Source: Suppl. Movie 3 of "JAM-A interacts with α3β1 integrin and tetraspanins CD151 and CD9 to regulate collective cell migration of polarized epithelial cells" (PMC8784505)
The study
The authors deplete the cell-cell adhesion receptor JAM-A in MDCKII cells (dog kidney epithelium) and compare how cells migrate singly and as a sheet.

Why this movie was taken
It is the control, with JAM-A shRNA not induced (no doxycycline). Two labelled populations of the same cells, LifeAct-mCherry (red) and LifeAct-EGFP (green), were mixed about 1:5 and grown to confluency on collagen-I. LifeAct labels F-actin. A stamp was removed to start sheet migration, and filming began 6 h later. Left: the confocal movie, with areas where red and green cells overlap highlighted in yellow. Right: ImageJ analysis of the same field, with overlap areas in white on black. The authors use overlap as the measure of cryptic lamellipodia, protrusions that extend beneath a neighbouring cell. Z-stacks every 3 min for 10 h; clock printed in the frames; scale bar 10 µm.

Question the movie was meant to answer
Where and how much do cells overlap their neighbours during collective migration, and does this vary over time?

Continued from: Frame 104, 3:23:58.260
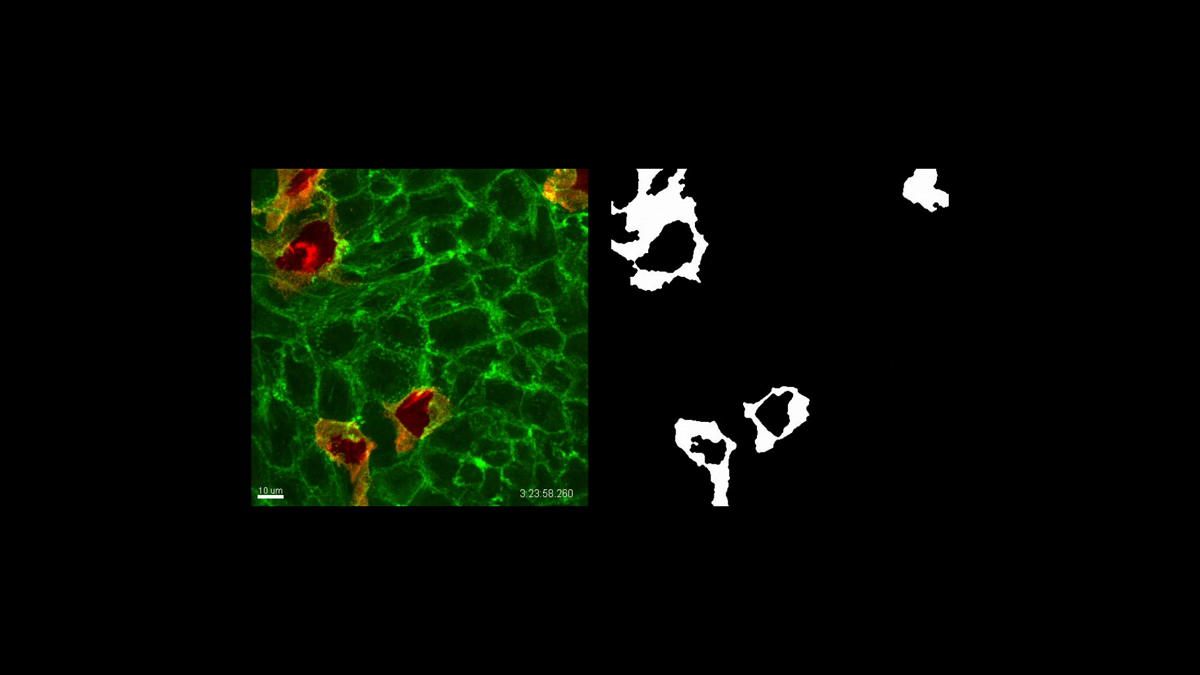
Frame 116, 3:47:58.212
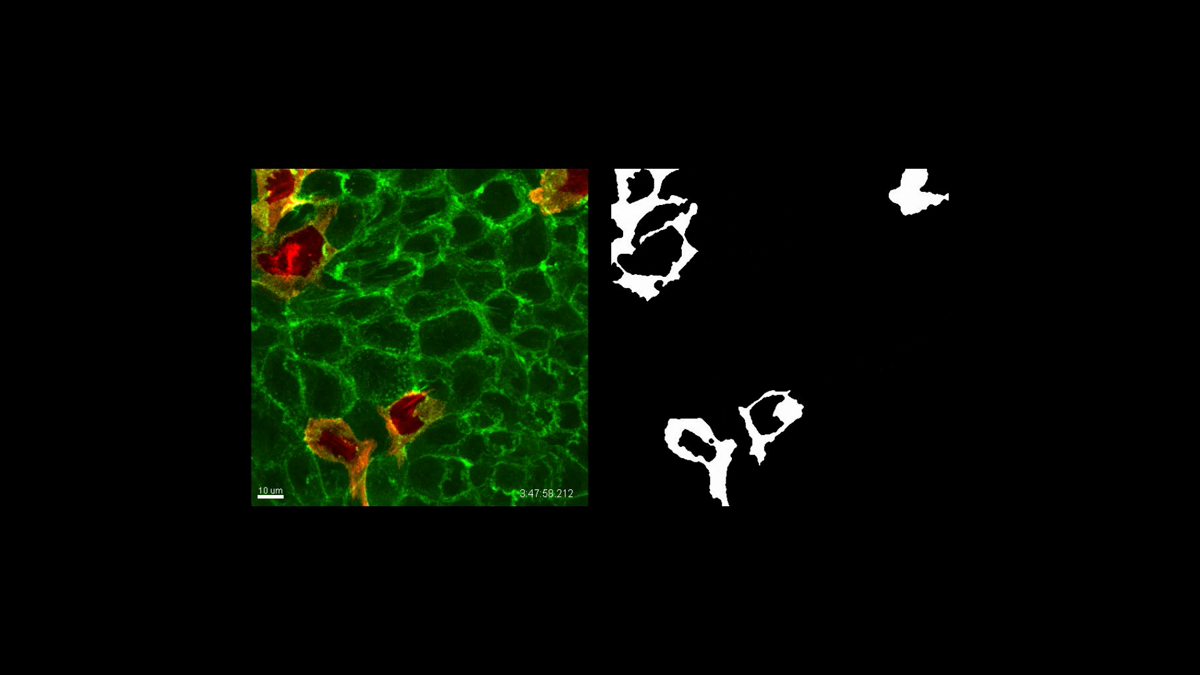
The large cell fires another actin pulse at its lower flank. LifeAct-mCherry dims deep in the cell by 3:33, appears as a small ring at that flank at 3:36, widens by 3:39, reaches the interior by 3:42 and is bright deeper inside by 3:48. Peaks at 2:42, 3:00, 3:18 and 3:39 support a rhythm of roughly 18 to 21 minutes. In this pulse the interior is dark before the flank lights up, so the actin travels inward, suggesting a circular ruffle or actin wave, possibly closing into a macropinosome. The scored overlap turns ragged as the flank actin dims, but the lobe does not withdraw; it ends about 4 µm farther out.

The shared overlap between this cell and the upper cell opens abruptly between 3:45 and 3:48. A poorly overlapped EGFP cell was already visible there, so the mask had probably been overcounting.

The lower cell's left flank and body move about 4 µm, the same as the surrounding sheet, while its opposite corner stays put. The corner no longer keeps pace, reviving the stretched-membrane reading. The small cell's second front extends about 5 µm but tapers to a spike, so protrusion is probably narrowing.

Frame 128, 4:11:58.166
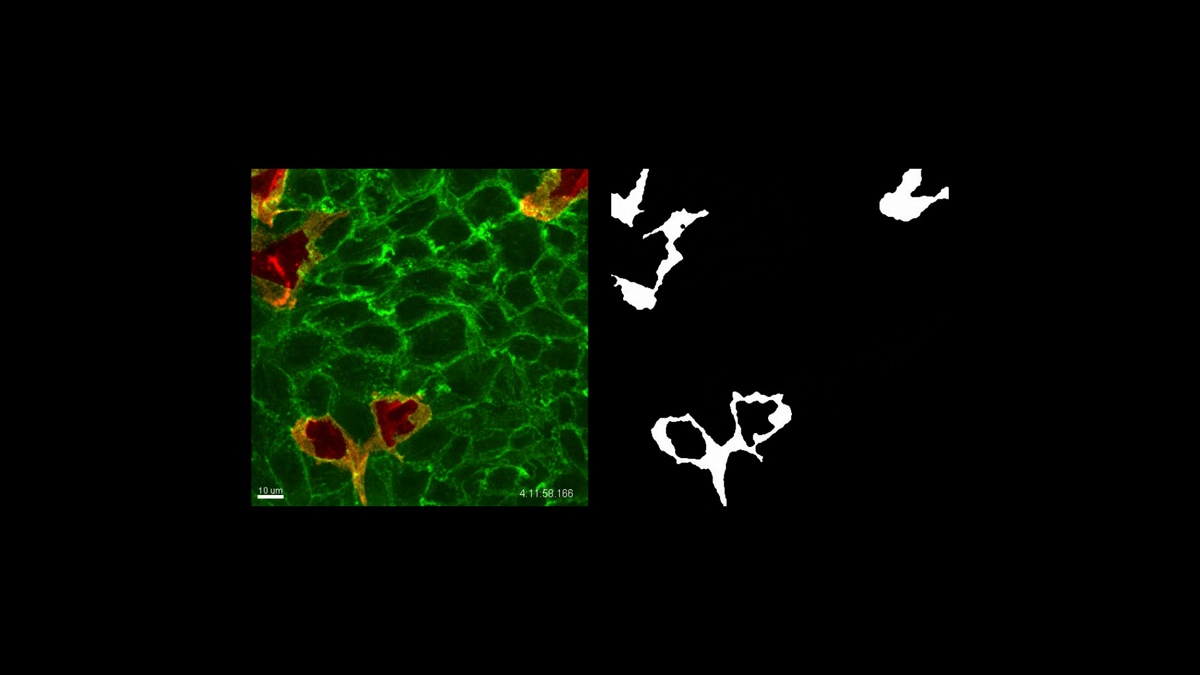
The large cell puts out a process toward its rear, against the direction of travel. From the upper rear corner, beside the EGFP cell and away from where the earlier tail ran, its tip extends about 4 µm backward between 3:51 and 4:12, although the sheet moves about 4 µm the other way. LifeAct-mCherry is bright at that tip at 3:57 to 4:06, so this begins as active protrusion and not as a stretched tail, while the body moves about 6 µm toward the margin.

At its lower flank actin pulses again, less cleanly than before. LifeAct-mCherry forms an arc there at 3:54 and a ring at 4:00, and is bright at the flank and deep inside together at 4:09. A peak near 4:00 fits the rhythm of about 20 minutes, but there is more than one ring.

The small cell's front does not simply narrow as I suggested: by 4:00 a new lobe beside the spike reaches the lower cell's trailing corner, and their scored overlaps merge. The lower cell is carried about 5 µm toward the margin, little more than the sheet, as its opposite process thins to a strand, probably becoming a tail again.

At 3:51 the mask briefly fills the EGFP cell between the large and upper cells, supporting overcounting. Both mCherry cells are now leaving the field, so part of their lost overlap is not retraction.

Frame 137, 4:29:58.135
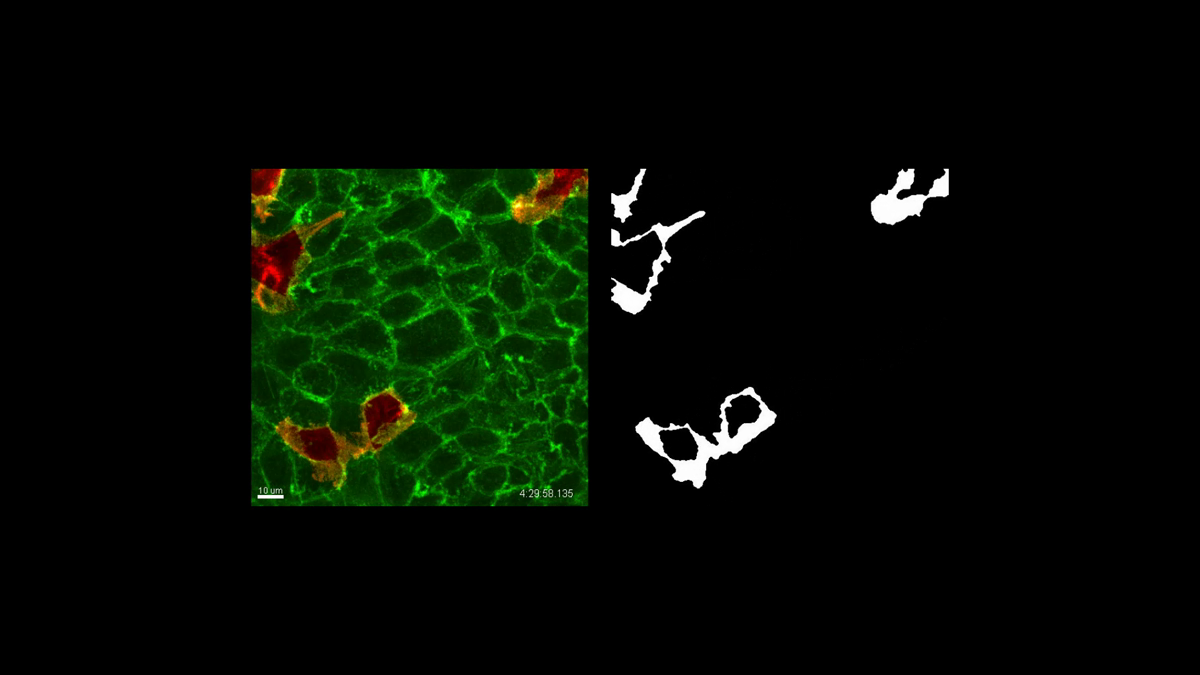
The lower cell has released its tail and started protruding at the same place. Its thin strand shortens by about 9 µm, mostly between 4:15 and 4:18, confirming the tail reading. By 4:21 a broad, ragged overlap fan spans that lower flank, narrowing to a lobe by 4:30. Actin-driven protrusion probably followed adhesion release, while the left front gained about 5 µm. The small cell moves about 6 µm, against 3 to 4 µm for the sheet, as its broad overlap shifts from its far end to its lower flank, so its overlap is again redistributed.

The large cell's LifeAct-mCherry ring opens at its lower flank by 4:18 to 4:21, fitting the 18 to 21 minute rhythm, but another opens at 4:27, before actin brightens deep inside at 4:30. Each cycle may therefore hold more than one ring. Its rear-directed process has become a tail: the tip stops extending and moves only about 1 to 2 µm as the body pulls away, thinning into a straight strand, so the attachment holds.

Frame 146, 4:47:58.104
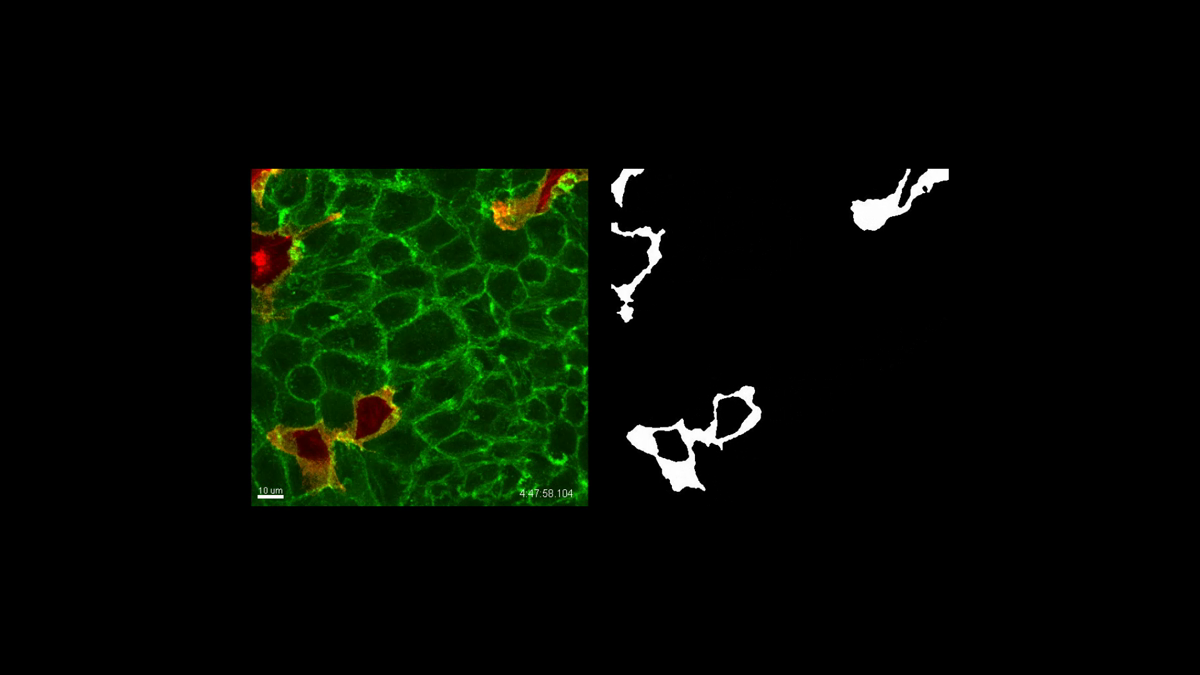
The mCherry cell farthest behind the margin now crawls with a clear front. Its blunt, actin-rich overlap lobe advances about 7 to 8 µm toward the margin at a fairly even pace, about three times as fast as the sheet around it, while the cell body stretches thin behind. This fits a cryptic lamellipodium well behind the leading edge.

The lower cell sustains two protrusions: its left lobe swings outward by about 5 µm, and its lower lobe widens into a blunt fan without lengthening much. The body moves only about 2 µm, perhaps because the fronts pull in different directions. The small cell advances about 4 µm as its broad lower-flank overlap thins and its rear flank draws in, but one rear corner stays put and becomes a new, probably adhesive, point.

In the large cell, LifeAct-mCherry is bright deep inside at 4:30 and again at 4:48, fitting the rhythm, with another internal ring at 4:36. Its tail stays nearly fixed; the mask drops it at 4:48 although it remains visible, so that loss is not retraction.

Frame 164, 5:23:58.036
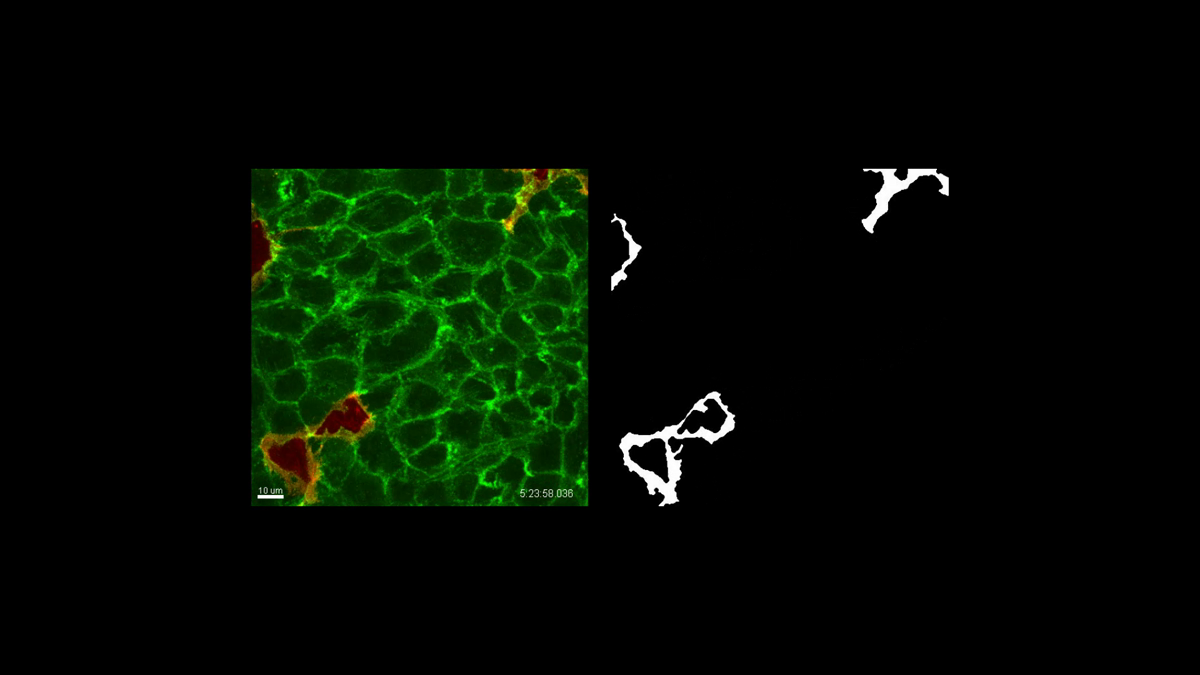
Two cells now move their bodies into ground their protrusions took first. The lower cell's left lobe gains only about 3 µm while its body advances about 9 µm. From 5:12 the non-overlapped, mCherry-only interior spreads into both its left lobe and lower fan, leaving rims. The small cell fills the gap toward the lower cell with overlap by 5:06, then its interior enters that bridge from 5:12 as the rear corner, its point blunted by 5:06, advances about 13 µm. Probably contraction and cytoplasmic flow follow a cryptic protrusion while EGFP neighbours pull off its top, so falling overlap here means conversion, not retraction.

The rearmost cell instead loses its front: the lobe forks by about 5:06, its margin-facing tip withdraws by 5:18, and a narrow process remains. Its lamellipodium was thus transient.

The large cell's actin brightens again at 5:06 to 5:12, compatible with its rhythm, before the cell largely leaves the field. Its tail creeps forward as a faint strand, which the mask misses from 5:18.

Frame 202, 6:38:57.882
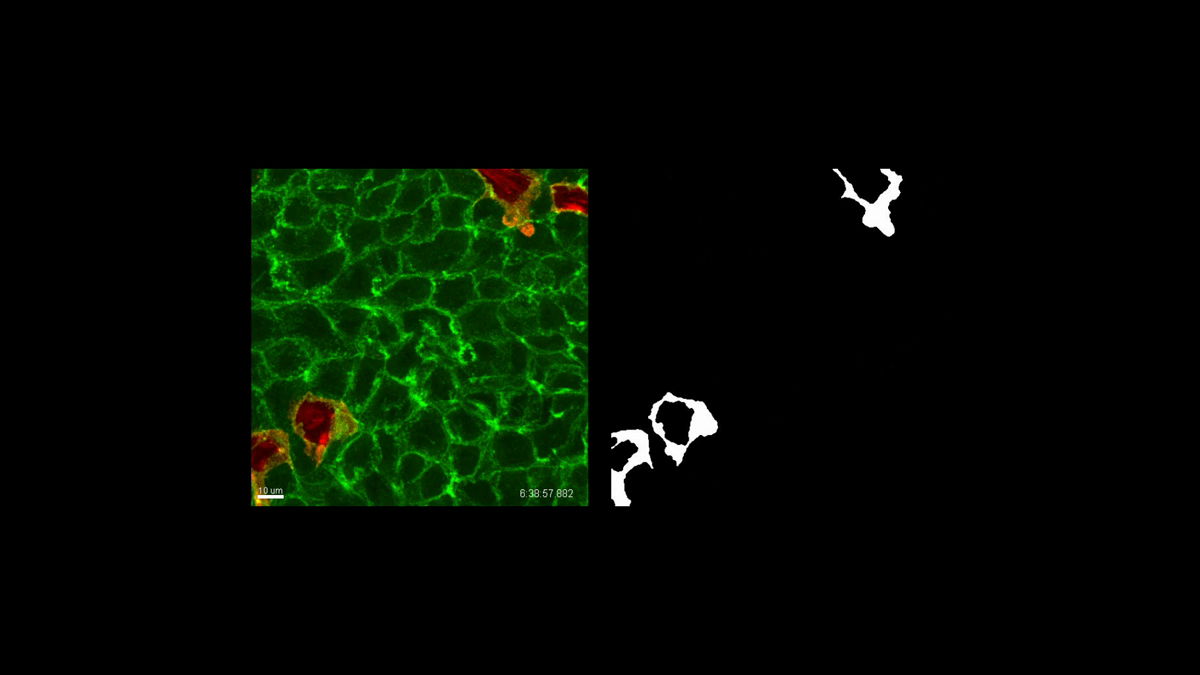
The small cell has lost its bridge to the lower cell while a neighbour appears to push in over or under its rear. The bridge holds to about 6:00 but is gone by 6:12, as does its rear spike, so adhesions probably released at both sites. From 6:12 the cell's non-overlapped interior draws in about 8 µm from the trailing flank, while the outer edge follows only about 3 µm. The broad overlap between them fills with bright EGFP actin, a burst at 6:15 and then a fan by 6:39, while overlap on the margin-facing side stays dim. It is therefore probably an EGFP neighbour's protrusion, with lagging membrane of the small cell beneath or above it, and not a new lamellipodium of its own.

The rearmost cell restarts protrusion at a new site. Its old process shortens to a thin strand by 5:48; by 6:12 a lobe rich in LifeAct-mCherry appears beside it and advances about 10 µm to 6:39, ending in a rounded, actin-bright knob, perhaps a ruffle or bleb. Front activity this far back thus recurs.

The lower cell sends a process toward the margin as it leaves the field. The large cell's tail fades by 5:48 before that cell exits, and the second rear mCherry cell is scored at 6:27 but not at 6:39, so total overlap remains unreliable.

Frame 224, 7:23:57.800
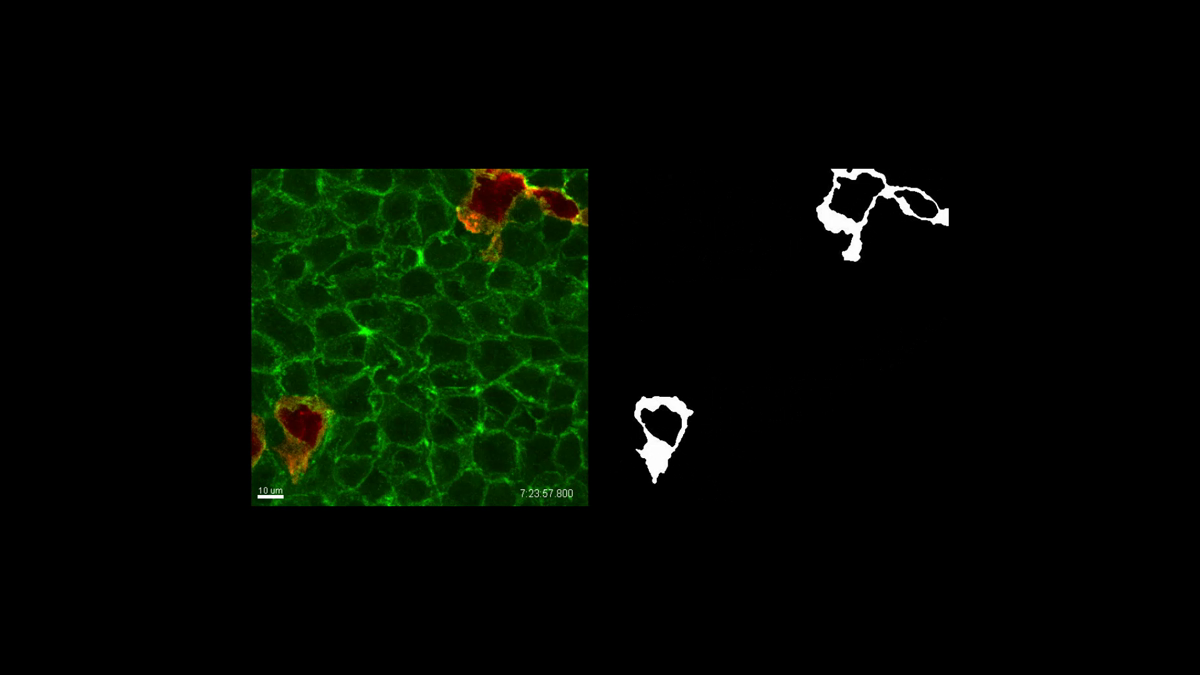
The small cell has swapped ends: its rear draws up while a new front extends toward the margin. Its trailing overlap still holds a fan of bright EGFP actin, strongest from about 6:45 to 7:09, so a neighbour's protrusion probably fills much of it; it then narrows to a rim as the cell's outer edge moves in about 10 µm, close to the pace of the sheet. Opposite, a narrow process lengthens by 6:54, broadens into a ragged fan at 7:09, then tapers by 7:24; its tip gains about 10 µm, the body only about 6 µm. The cell is thus protruding under neighbours at one end while it is overlapped by one at the other.

The rearmost cell's process advances about 17 µm, and its actin-rich end persists for at least 36 minutes, favouring a ruffling lamellipodial tip over a bleb. From 7:09 a second lobe grows on its outer flank; by 7:24 LifeAct-mCherry is bright there while the older process has dimmed, so actin assembly has probably shifted sites.

EGFP cells keep a bright actin focus where their borders converge from 6:54, perhaps a tensed multicellular junction. The lower cell drops from the mask as it exits, while the second rear cell is scored again from 6:48.

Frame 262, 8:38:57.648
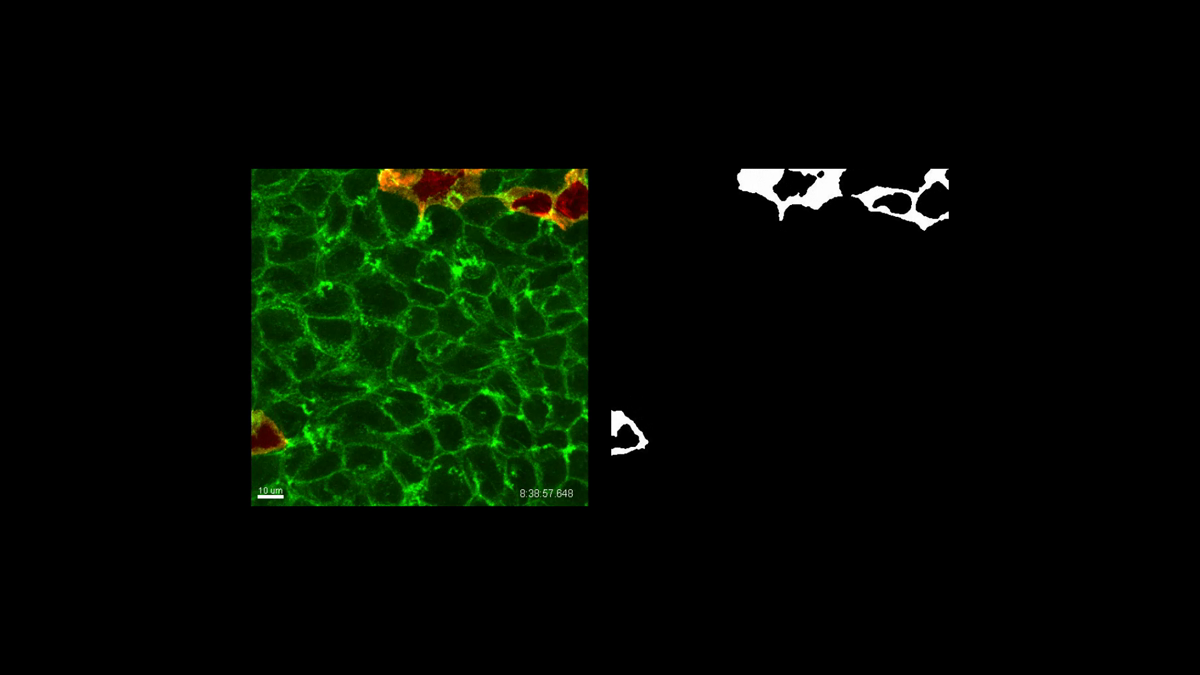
The rearmost cell turns and crawls along a new axis, led by the flank that had just become actin-rich. Its old margin-facing process thins to a spike by 7:51 and is gone by 8:03, supporting the shift of actin assembly. The new front advances about 30 µm, its edge still bright with LifeAct-mCherry, and the body follows by about 23 µm, well ahead of the 11 to 15 µm covered by the sheet. The fan below it, broad and ragged at 8:03, shrinks to two points by 8:27, probably lingering attachments, and only one remains by 8:39. The second rear cell moves only about 10 µm, and the overlap linking the two stretches thin and parts after 8:27.

The small cell broadens its front into a lobe bright with LifeAct-mCherry at 7:36, and its non-overlapped interior then widens by 8:15 as it exits. EGFP actin brightens at its rear at 7:36, 8:03 and most strongly at 8:21 to 8:30, when it covers one flank, so much of that overlap is probably a neighbour's protrusion. Curled actin patches in several EGFP cells by 8:39 suggest that unscored cells ruffle too.

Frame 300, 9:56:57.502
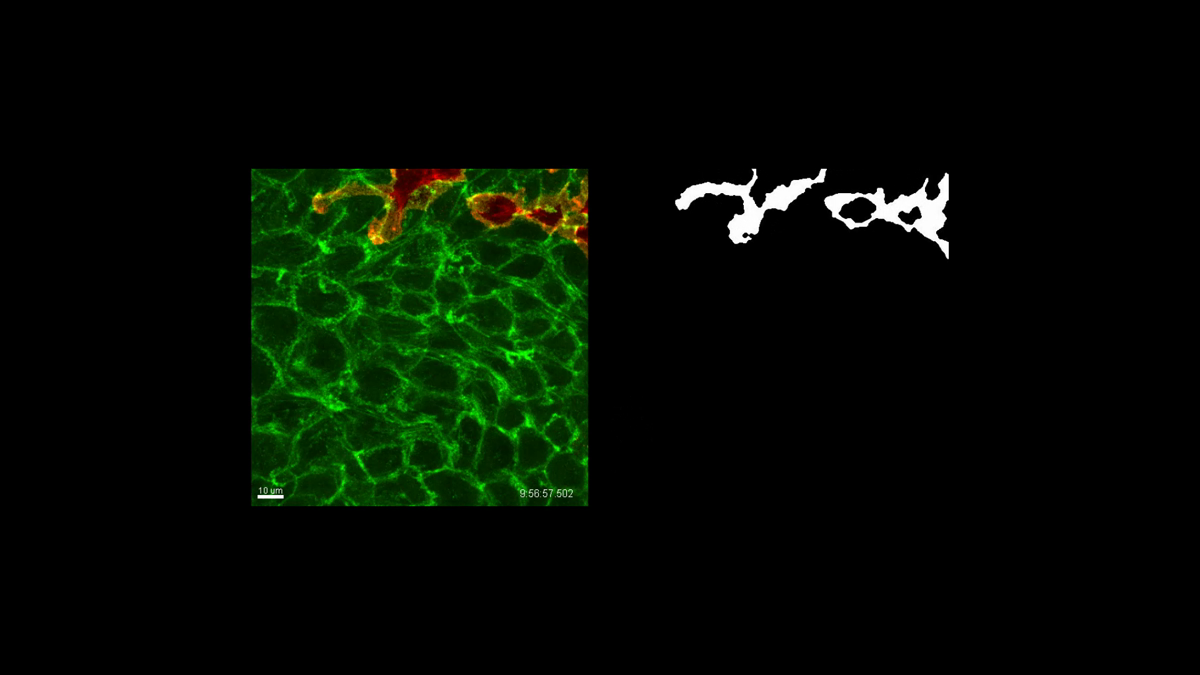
The rearmost cell now drives two fronts at once, while its body falls behind the sheet. Its leading process advances about 25 µm, only a little farther than the 15 to 20 µm covered by the cells around it, thinning to a narrow arm with an actin-rich tip; the body moves about 6 µm, so much of the arm's length comes from the body being left behind. The last lower point shrinks to a blunt corner by 9:06, fitting a lingering attachment, but from 9:12 an actin-rich bud nearby grows into a new process with a rounded end. It reaches about 15 µm by 9:42, then stalls and fills from its base with non-overlapped interior. Competing traction from the two fronts probably holds the body, though its attachments beyond the field are hidden.

The second rear cell rounds out its pointed front by 9:06 and advances about 10 to 12 µm. The cell behind it gains overlap as its non-overlapped interior shrinks, mainly after 9:30, through its own spreading or EGFP neighbours pushing in.

EGFP cells show more long, aligned actin bundles by 9:57, suggesting shared tension, although a focus change could contribute. The mask drops the small cell by 9:06, before it exits. To the end, overlap remains local and unsynchronized.

